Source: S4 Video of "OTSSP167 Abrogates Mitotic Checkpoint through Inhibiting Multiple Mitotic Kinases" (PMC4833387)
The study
The authors treat cultured human cancer cells with OTSSP167, a small molecule developed as an inhibitor of the kinase MELK, and ask whether and how it affects mitosis, using live imaging and biochemistry.

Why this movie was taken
It is the drug-treated half of a pair; in the matching control only the solvent DMSO is added. MCF7 cells stably expressing mRFP-histone H2A (red, marks chromosomes/chromatin) were first arrested in mitosis with nocodazole, which depolymerises microtubules. OTSSP167 (100 nM in the methods) was then added with nocodazole still present. Single panel: phase contrast (grey, cell outline) overlaid with RFP, 40x objective, one frame about every 3 min, 60 frames. The printed clock (h:min:s) runs from 00:01:34 to 02:59:40. Filming began about 4.3 min after drug addition because of refocusing; how the clock's zero relates to drug addition is not stated. No scale bar is given.

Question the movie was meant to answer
How do the shape of a nocodazole-arrested mitotic cell and its chromatin behave over time after OTSSP167 is added?

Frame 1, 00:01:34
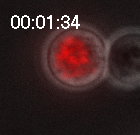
This MCF7 cell is held in mitosis by its own spindle assembly checkpoint. Nocodazole removes the microtubules, so kinetochores stay unattached. From other work, such kinetochores recruit Mps1, Bub1 and Mad proteins, with Aurora B and haspin supporting them, and generate a diffusible inhibitor of APC/C-Cdc20. Cyclin B and securin therefore persist, and Cdk1 stays active. Cdk1 activity keeps chromosomes condensed and the nuclear envelope disassembled, and it maintains the stiff actomyosin cortex and reduced adhesion that round the cell.

OTSSP167 tests whether the kinases behind this state can be inhibited without restoring a spindle. If the checkpoint fails, the cell should leave mitosis with no chromosome segregation; if it holds, the cell should stay round with condensed chromatin.

At the start of filming the arrest looks intact. The cell is nearly spherical with a smooth, sharp edge, and its mRFP-H2A chromatin forms an irregular, lumpy mass with no metaphase plate or separated sets, as expected without microtubules. Individual chromosomes are not resolved, so the degree of condensation is uncertain. The adjoining cell is also round but shows no clear mRFP-H2A signal, so its cell-cycle state cannot be judged. The drug has probably been present for only minutes, and no response is evident yet.

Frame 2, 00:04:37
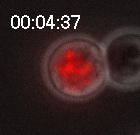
The cell is still arrested in mitosis, with no sign yet that Cdk1 activity has fallen: its cortex remains round and smooth, without blebs, furrow or spreading, and its mRFP-H2A chromatin is still one irregular mass. Three minutes is short for a checkpoint failure to show. Even if OTSSP167 were already inhibiting kinetochore kinases, APC/C would first have to be released and cyclin B degraded before shape or chromatin could change.

The whole cell has shifted by roughly a fifth of its diameter along its neighbour, carrying its chromatin with it. The neighbour hardly moved, so stage drift alone does not explain this. A rounded mitotic cell keeps few adhesions, so it was probably displaced or rolled passively, perhaps by medium settling after drug addition. The chromatin lumps look somewhat more distinct, but their broad arrangement persists; a small rotation or focus change would explain this as well as further compaction.

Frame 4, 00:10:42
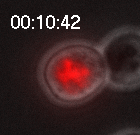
The arrested cell shows its first small departure from a sphere, and its chromosomes appear to be drawing together. Over six minutes its outline has become slightly oval, longer toward the neighbour, while its mRFP-H2A lumps have merged into a tighter, brighter mass lying away from that contact and leaving more chromatin-free cytoplasm beside it. The intermediate stage makes the chromatin change look gradual.

This could be the start of mitotic exit: if OTSSP167 has weakened checkpoint signalling, cyclin B loss would lower Cdk1 activity and let cortical tension become uneven. In other human cells, chromosomes cluster at exit as Ki-67 changes its surface behaviour, even without a spindle. But rolling or a focus change could also merge the lumps, and pressure from the neighbour could distort the cell. With no bleb, furrow, spreading or decondensation, exit is not established. The cell's continued slow displacement makes a one-off settling of medium less convincing.

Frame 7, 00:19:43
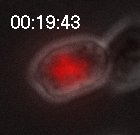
The cell has changed from nearly round to a blunt oval, so its cortex is no longer under even tension. Most of the lengthening comes in the first three minutes, by 00:13:43, with slower stretching after that; the flanks straighten and the long axis points toward the neighbour. Pushing by the neighbour should shorten the cell along that axis, so my earlier pressure explanation now looks weak. With nocodazole present, spindle elongation is also unlikely. Actomyosin tension may be stronger along the flanks than at the ends; exit-like contraction as Cdk1 falls would do this, though cyclin B is not observed and a direct drug effect on the cortex remains possible. The neighbour offers another explanation: its rim dims and blurs over the same minutes as it starts to flatten. If the two cells adhere, as mitotic and adjoining cells do elsewhere (PMC10104879), its spreading could free space or pull on the contact.

The chromatin stays as one mass, with no separation into two sets. Its mRFP-H2A signal becomes dimmer and smoother and spreads slightly, while the total signal falls by less than a tenth. Bleaching is therefore a minor factor at most, but defocus could account for the change, and decondensation is not established. No bleb or distinct furrow has formed.

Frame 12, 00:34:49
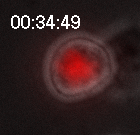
The cell rounds up again, so its elongation was reversible. Over 15 minutes the end away from the neighbour draws in and the waist widens, turning the blunt oval into a nearly round cell with one flattened flank; most of the shortening comes between about 25 and 29 minutes.

The actomyosin cortex has probably evened out its tension after a transient imbalance. That could be an early, unsustained contraction during checkpoint failure, or a fluctuation in a cell whose Cdk1 is still high; in suspended fibroblasts, myosin-driven cortical force fluctuations persist without microtubules, though over seconds rather than minutes (PMC4275901). An oval cell tipping upright would also look rounder, and the broader edge fringes show that focus or cell height has changed.

The neighbour takes the opposite course: its bright rim fades to little more than half its starting strength and its outline becomes low and diffuse, so it has probably flattened onto the dish. The treated cell's rounding therefore is not a response shared by the field, and release from its contact with a rounded neighbour may have contributed.

The mRFP-H2A chromatin remains one irregular, lobed mass, neither split nor clearly decondensed. With no furrow, bleb or spreading, mitotic exit is still not established about half an hour into filming.

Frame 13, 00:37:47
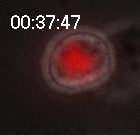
The cell stays in its rounded, arrested-looking state, and the cortex has not resumed the earlier elongation. Over these three minutes the whole cell shifts by about a tenth of its diameter along its neighbour, which stays nearly still. The mRFP-H2A mass moves with it and keeps its lobed shape and its place within the cell, so this is movement of the cell body rather than of chromosomes inside it. Weak adhesion, as in other mitotic cells, probably lets it slide or roll. Uneven cortical tension pushing against the neighbour could also contribute.

The flattened flank persists and may be very slightly dented, making the cell marginally broader than tall. That would fit a local patch of stronger actomyosin contraction, but the change is too small and the edge too soft to call a furrow. The chromatin has neither split nor clearly decondensed, so these frames do not show whether OTSSP167 has begun to lower Cdk1 activity.

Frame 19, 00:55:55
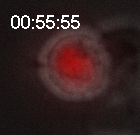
The cell still keeps its mitotic roundness, but a thin process now appears to emerge from it, the first local change at its margin since the elongation reversed. For most of the interval the cell stays round and its flattened flank fills out, so that patch was not an early furrow. Then, within the last three minutes, a narrow gap interrupts the rim on the side away from the neighbour. A short phase-dark streak runs outward through the gap, and the cell's inner contour does not bend inward beside it, so this is not cortical ingression.

The process is probably a new actin protrusion, or cytoplasm entering a retraction fibre left attached when the cell rounded. In other cells such fibres keep mitotic cells tethered to the substrate and guide respreading (PMC7614879). Either would fit adhesion recovering as Cdk1 falls under OTSSP167, but a particle touching the rim could also look dark, and one frame cannot show whether the structure will last. The rim facing the neighbour also becomes ragged, perhaps as the cell begins to lower there.

The mRFP-H2A chromatin remains a single mass, so no segregation accompanies this. It spreads by about a fifth in area and dims by about a fifth at its brightest, while losing under a tenth of its total signal. Spreading therefore matters more than bleaching, but defocus could produce it, so decondensation is still unproven.

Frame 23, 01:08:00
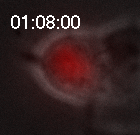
The cell is now losing its rounded form and appears to be re-spreading, the strongest sign so far of mitotic exit. Over 12 minutes its outline tapers to a blunt point on the side away from the neighbour. Its opposite side broadens and its rim fades into the neighbour's, mostly after about 1:02. The gap in the rim persists at the tapering point without cutting inward, and by 1:08 the phase-dark streak extends further out through it, so a thin, attached process probably emerges there.

In other cells, mitotic integrins bind matrix but cannot link to actomyosin, which prevents spreading (PMC10104879); Cdk1-cyclin B1 also drives loss of the integrin activator kindlin at mitotic entry (PMC9106588). Falling Cdk1 activity would lift these blocks, and actin can drive spreading without microtubules. This fits OTSSP167 overriding the checkpoint, although a direct effect on cortex or adhesion could look similar.

The mRFP-H2A chromatin stays one unsegregated mass but becomes dimmer, smoother and more diffuse at its margin. It covers about a fifth more area than at 00:55:55 while its total signal falls by less than a tenth, so the dimming is mainly signal spreading out. Decondensation would fit, but defocus and flattening of the cell still prevent a firm reading.

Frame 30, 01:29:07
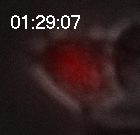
The cell keeps flattening and re-spreading, and after 20 minutes without reversal, unlike the earlier elongation, mitotic exit is now the best reading. Its rounded outline becomes an angular, roughly polygonal one: the free flank straightens steadily, and the rim on the side nearest the process weakens and breaks into patches. A thinner cell gives a weaker phase halo, and straight edges between corners suggest a cortex pulled taut between new adhesions. Actin and integrins probably drive this, since nocodazole is still present. By about 1:20 a distinct border with the neighbour appears, so the earlier fading of that rim did not mean the two cells had merged.

The mRFP-H2A chromatin stays a single mass but covers about a third more area, with a lower peak and smoother texture. Its total signal hardly changes, so the chromatin is spreading out rather than bleaching. Decondensation into one unsegregated nucleus is the more plausible cause, though flattening or defocus could contribute. No furrow forms. This pattern fits checkpoint override and Cdk1 loss under OTSSP167, although neither is measured here.

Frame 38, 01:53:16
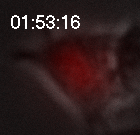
The cell keeps spreading without microtubules and now looks anchored at its corners, which strengthens the case for mitotic exit. The process on the side away from the neighbour becomes distinct by about 1:38, reaches further out by 1:47 and is still extended at 1:53, and the free flank lengthens and bends to follow its base. A hollowed edge beside a protrusion suggests an actomyosin cortex pulled between adhesions. In other cells, actin polymerisation and renewed integrin attachment can drive this once Cdk1 falls, although some of the process may be an old retraction fibre being refilled. The cell body also broadens slightly toward the neighbour, and their shared border becomes patchy, perhaps as the cells flatten against each other.

The mRFP-H2A chromatin remains one smooth, dim mass that broadens more slowly than before, by roughly a tenth in area, with its total signal unchanged. That fits one unsegregated nucleus whose fastest expansion came earlier, but no nuclear rim is resolved, and defocus still limits any claim about decondensation or envelope reassembly.

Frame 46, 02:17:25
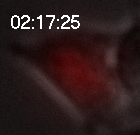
The cell continues to spread and is turning its thin process into a broad, tapering part of the body. The process first falters, becoming shorter and fainter between about 1:56 and 2:02. It then extends again, past its earlier reach, and swings toward the line of the free flank by 2:08, and its base widens. A protrusion that draws back and returns suggests its tip attached only weakly at first. The hollow in that flank fills until the edge runs nearly straight from process to far corner. Cytoplasm is probably flowing in behind an actin-driven, newly attached tip, while cortical tension straightens the edge between adhesions. Since nocodazole should still block microtubules, this polarity probably comes from actin and adhesion alone. The body also widens toward the neighbour. More than an hour of net spreading fits an interphase-like state with low Cdk1.

The mRFP-H2A chromatin remains one smooth mass, now somewhat longer parallel to the free flank and nearly a fifth larger in area. A nucleus stretched with the flattening cell would look like this, with no segregation. Its peak dims by about a tenth while its total signal changes little, so the same chromatin is spreading over more area. Envelope reassembly remains unseen.

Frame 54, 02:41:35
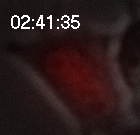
The cell now looks increasingly like an interphase cell with one undivided nucleus. Over 24 minutes its mRFP-H2A chromatin grows by about a sixth in area into a long oval parallel to the free flank, lengthening toward the flank's far corner, with its total signal unchanged. That would fit chromatin decondensing while the spreading cell stretches its nucleus as Cdk1 stays low. The chromatin margin stays soft, so the frames do not show whether an envelope has re-formed, and no envelope marker is present. A few phase-dark patches overlie the chromatin and may be nucleoli, which reassemble after mitosis in other cells. However, the mRFP-H2A signal shows no matching dips, as histone-poor nucleoli might; blur could hide them, or the patches may be gaps or cytoplasmic material above the nucleus.

The border with the neighbour grows from patches into a nearly continuous line, mostly after 2:26, so the two cells remain separate. The process widens, while the free flank stays taut and shifts outward by roughly a tenth of the original cell diameter. Spreading therefore continues, probably still carried by actin and adhesions. This supports exit without segregation or cytokinesis.

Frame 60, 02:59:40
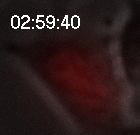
The cell is approaching a new steady state: flattened, interphase-like, with one unsegregated mass of chromatin. Over 18 minutes it does not round up again. The process holds its position, and the taut free flank and the border with the neighbour move outward only slightly, so actin and adhesions now nearly balance cortical tension. The border straightens but remains present, with no furrow.

The mRFP-H2A chromatin keeps its long oval form and broadens by about another tenth in area, shifting slightly toward the flank's far corner, so it has not quite stopped expanding. Phase-dark patches recur at similar places over it, which suits stable structures such as nucleoli better than passing gaps. They still have no counterpart in the mRFP-H2A signal, however, so a lobed nucleus or overlying cytoplasm remains possible, and envelope re-formation is unproven.

Across the movie, a rounded mitotic cell respread and its chromatin broadened as one mass, fitting checkpoint override and Cdk1 loss despite nocodazole. In the matching DMSO movie the cell stays round with compact chromatin for the same three hours, which argues against light exposure or nocodazole alone over this period. With one cell per condition, spontaneous slippage is less likely but not excluded. Neither cyclin B nor the kinase responsible can be judged here; elsewhere OTSSP167 hits many kinases (PMC5605198) and still acts on cells lacking MELK (PMC5365317).

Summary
Nocodazole removes microtubules, so unattached kinetochores should keep the spindle assembly checkpoint active, preserving cyclin B and Cdk1 activity. That state explains the round MCF7 cell with lumpy, unaligned mRFP-H2A chromatin at 00:01:34. By 00:10:42 its chromosomes appear to draw into a tighter mass. The cell then elongates, mostly by 00:14 and until about 00:20, while its neighbour starts to flatten; it is nearly round again by 00:35, so this early change was reversible. At 00:55:55 a thin process breaks through the rim without any inward furrow. From about 01:02 the cell loses its rounded form and re-spreads, becoming angular by 01:29 and anchored at its corners by 01:53. The process draws back briefly around 02:00, then extends for good. Spreading is nearly complete by 02:59:40. The chromatin broadens as one dimming mass, ending as a long oval about four times the area of its tightest state, without segregation or cytokinesis. Its total signal falls by about a quarter overall, nearly all before about 01:20, while the area keeps growing, so most of the dimming is spreading rather than bleaching. Actin and adhesions probably drive the re-spreading. The likeliest explanation is mitotic exit through checkpoint override and falling Cdk1 activity, though neither was measured.

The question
Cell shape is clear: the cell is round at 00:01:34, transiently oval at 00:19:43, round again with a thin process emerging at 00:55:55, and flattened and angular at 01:53:16 and 02:59:40. Chromatin never separates into two sets, and it changes from a lumpy mass to a smoother, broader oval, as decondensation would produce. Defocus and flattening limit that reading, and no envelope marker is present. Exit without division is therefore well supported for this cell. The matching DMSO cell stays round for three hours with compact chromatin of nearly constant area and signal, which makes OTSSP167 the likely cause. More cells are needed, because occasional slippage could look the same. The movie does not identify the kinase: OTSSP167 hits many kinases (PMC5605198) and still acts on cells lacking MELK (PMC5365317).

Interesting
1. The chromosomes appear to cluster and the cell elongates reversibly some 40 to 50 minutes before lasting re-spreading. A cell released from nocodazole into OTSSP167 also tightens its chromatin and elongates before flattening, whereas the DMSO-treated arrested cell does neither clearly. An early phase of exit is therefore plausible; in other cells chromosomes cluster through Ki-67 when Cdk1 is inhibited (PMC8786303). Rolling, or the flattening neighbour, could contribute. Confidence is moderate to low. Imaging cyclin B-GFP and a myosin reporter in three dimensions would test it.

2. No blebbing or furrow is evident in this cell, yet the cell released into OTSSP167 dents along its flanks before flattening, without dividing. Recovering microtubules may focus contraction there, or individual cells may vary. OTSSP167 might also inhibit a kinase needed to complete a furrow, such as Aurora B. The absence is moderately certain at this focus and frame interval; the cause is a guess. Compare RhoA activity and Aurora B substrate phosphorylation with cells given a Cdk1 inhibitor.

3. A process emerges through the rim, draws back once and becomes a lasting corner, giving the cell polarity presumably without microtubules. An old retraction fibre or retained adhesion may guide it, as such fibres guide respreading in other cells (PMC7614879). The process is fairly certain, its origin uncertain. Image paxillin and actin from before rounding, and confirm microtubule loss.

